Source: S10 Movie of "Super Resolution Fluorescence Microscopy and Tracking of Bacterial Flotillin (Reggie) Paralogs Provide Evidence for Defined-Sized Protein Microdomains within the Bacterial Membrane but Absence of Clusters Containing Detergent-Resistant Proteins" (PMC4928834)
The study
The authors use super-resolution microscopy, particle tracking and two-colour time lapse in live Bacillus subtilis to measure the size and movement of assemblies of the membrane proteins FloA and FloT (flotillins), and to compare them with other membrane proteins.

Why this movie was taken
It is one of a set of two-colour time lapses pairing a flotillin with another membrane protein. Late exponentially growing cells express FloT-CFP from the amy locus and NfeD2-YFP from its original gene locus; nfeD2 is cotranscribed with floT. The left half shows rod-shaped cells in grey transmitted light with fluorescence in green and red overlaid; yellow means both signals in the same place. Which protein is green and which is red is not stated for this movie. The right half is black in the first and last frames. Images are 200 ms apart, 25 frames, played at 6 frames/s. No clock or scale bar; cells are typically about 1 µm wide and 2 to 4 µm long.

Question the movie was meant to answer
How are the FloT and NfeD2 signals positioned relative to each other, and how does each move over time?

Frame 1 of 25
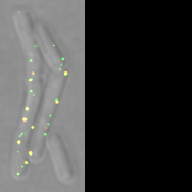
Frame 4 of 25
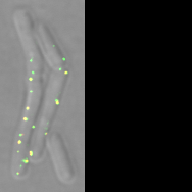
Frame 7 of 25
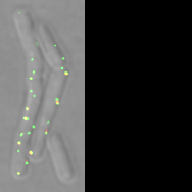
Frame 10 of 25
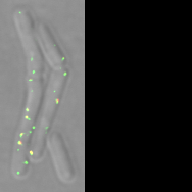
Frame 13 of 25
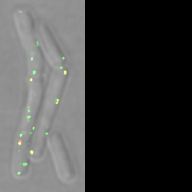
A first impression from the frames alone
The largest mixed assembly drifts steadily, carrying both labels at first, while other bright sites nearly hold still. The notes describe this site as losing partner and breaking up. They do not say that it also travels. It starts near the chain's outer flank and moves almost every image toward the cell midline and toward its upper neighbour. By the last third, the signal there sits about a third of a cell width away, roughly 0.3 µm if cells are 1 µm wide, and the gap to the upper neighbour has shrunk by about half. Many other foci share a much smaller shift in a similar direction, which I take to be stage or registration drift, and this does not account for the move. In the first 10 frames both labels move together, which is stronger evidence of a joint assembly than overlap at a fixed site. Other work shows slow directed motion around the cell for MreB-linked wall machinery, so a link to it is possible but only a guess. After frame 13 the signal is weak, so a different focus may have replaced the original.

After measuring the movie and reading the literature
Shared flotillin–NfeD2 spot moves; diffusion is enough
One bright membrane spot carrying both FloT and NfeD2 shifts about a tenth of a micrometre in under two seconds with both labels together; the paper already reports such joint movement, and random drifting in the membrane is enough to explain it, although the track is too short to rule out a directed push.

Flotillin FloT and its operon partner NfeD2 form shared spots in the Bacillus membrane. The first reader saw the brightest shared spot on the left chain travel steadily inward and upward while its neighbours stayed put, and wondered about wall-building machinery.

The movement is real but shorter and less special than described. After removing a field drift of 1.3 px up and 1.1 px right, this one spot moves 1.7 px, about 0.11 µm if a cell is 1 µm wide, during the first ten frames. Green and red give nearly the same vector. Its size in frame 1 is partly inflated by duplicated pixel rows and columns.

Several details do not hold. About half of the steps, not almost all, go the stated way. After frame 13 the signal is discontinuous, so the full 0.3 µm cannot be credited to one object. The gap to the upper neighbour shrinks from 11 to 4 px mostly because the neighbour site shifts downward. Another two-label spot moves about 0.25 µm the opposite way.

No motor is needed. With the paper's FloT diffusion constants, random walks move at least this far in 16 to 52% of simulated tracks, and the straightness is expected once the best of 22 tracks is picked. This does not rule a motor out: with ten frames, a run at MreB-like speed would usually be missed. The direction, more lengthwise than around the cell, speaks mildly against MreB, which runs almost perpendicular to the axis. A fixed unresolved pair whose brightness swaps ends fits less well in red, but three fixed sites fit green better than a moving spot, so it stays open.

Joint travel is supported for this spot and one other: 2 of 13 two-label foci moved more than 1 px in both channels. Over all 13 the displacements correlate at 0.89; without these two, 0.53. Three of 13 point apart, by under 1.4 px, and step-by-step jitter is hardly shared. Bleed-through is unlikely to be the whole cause, since most green foci have no red partner. Movies of FloT alone and NfeD2 alone contain moves of this size.

The source paper already states that FloT and NfeD2 move together in this movie and that FloT diffuses slowly. This is a single worked example of that. What is seen is the shared shift; its cause is inferred.

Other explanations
1. Flicker inside a fixed unresolved pair or elongated assembly, one end fading (about 20%). For: two fixed sites 1.3-1.6 px apart capture much of frames 1-10, with weights swapping back and forth (red 68:69, 3:120, 55:69 in frames 5-7) and 25 rather than 40 parameters; three fixed green sites fit better than a moving spot (96,625 vs 105,587). Against: two-site residual exceeds the moving spot (red 61,187 vs 25,487; green 141,192 vs 105,587) and the red spot does not broaden at mid-transition (sigma 1.08-1.12 px). Not excluded.
2. Directed motion, for example with MreB wall machinery (about 8%). For: straightish track, fitted speed about 75 nm/s, within published MreB speeds (37 ± 16 nm/s; 93 nm/s). Against: more lengthwise than around the cell, whereas MreB runs near 90 degrees to the axis. The lack of excess over diffusion counts for little given the low power.
3. Stage or registration drift (about 3%): removed; a second focus moves the opposite way.
Remaining 4%: processing artefacts of saturation or deconvolution.
Separate questions: replacement by another focus after frame 13 (about 70%; discontinuous signal). Bleed-through faking joint motion (about 10%): for, 94% of red foci have a green partner; against, only 37% of green have a red one and bright green in frames 11-13 carries little red.

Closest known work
Nearest: PMC4928834 (source, opened): same movie; joint FloT/NfeD2 motion and slow FloT diffusion already stated. Left as new: only the single-focus track and the remark that joint motion is not uniform in our measurement (3 of 13 foci, small residuals near measurement error).
PMC3551649 (passages read): FloT-YFP moves along random paths in or next to the membrane; one colour, no NfeD2 track.
PMC7360373 (passages read): losing flotillins slows MreB through membrane fluidity; MreB about 93 nm/s perpendicular to the axis; no FloT focus carried by MreB in the passages read.
PMC7468405 (passages read): MreB, RodA, PbpH at 33-38 nm/s, about 90 degrees; different proteins and direction.
The J Bacteriol 2012 flotillin/NfeD paper cited by these was not opened.

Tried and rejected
Stage drift as sole cause. Directedness against Brownian simulation: no excess, but power only 1-39%, or 71% at best, so inconclusive. Fixed one-site model: poor (206,153 vs 105,587 green; 119,094 vs 25,487 red); fixed two-site: worse than moving, not excluded; fixed three-site in green fits better than moving (96,625), in red no better than two sites (61,187). Shared step-by-step jitter at the target: weak (steps 0.2; detrended 0.54 in y, -0.23 in x). Over 150 paired steps in all foci the correlation is 0.40 in y and only 0.14 in x.

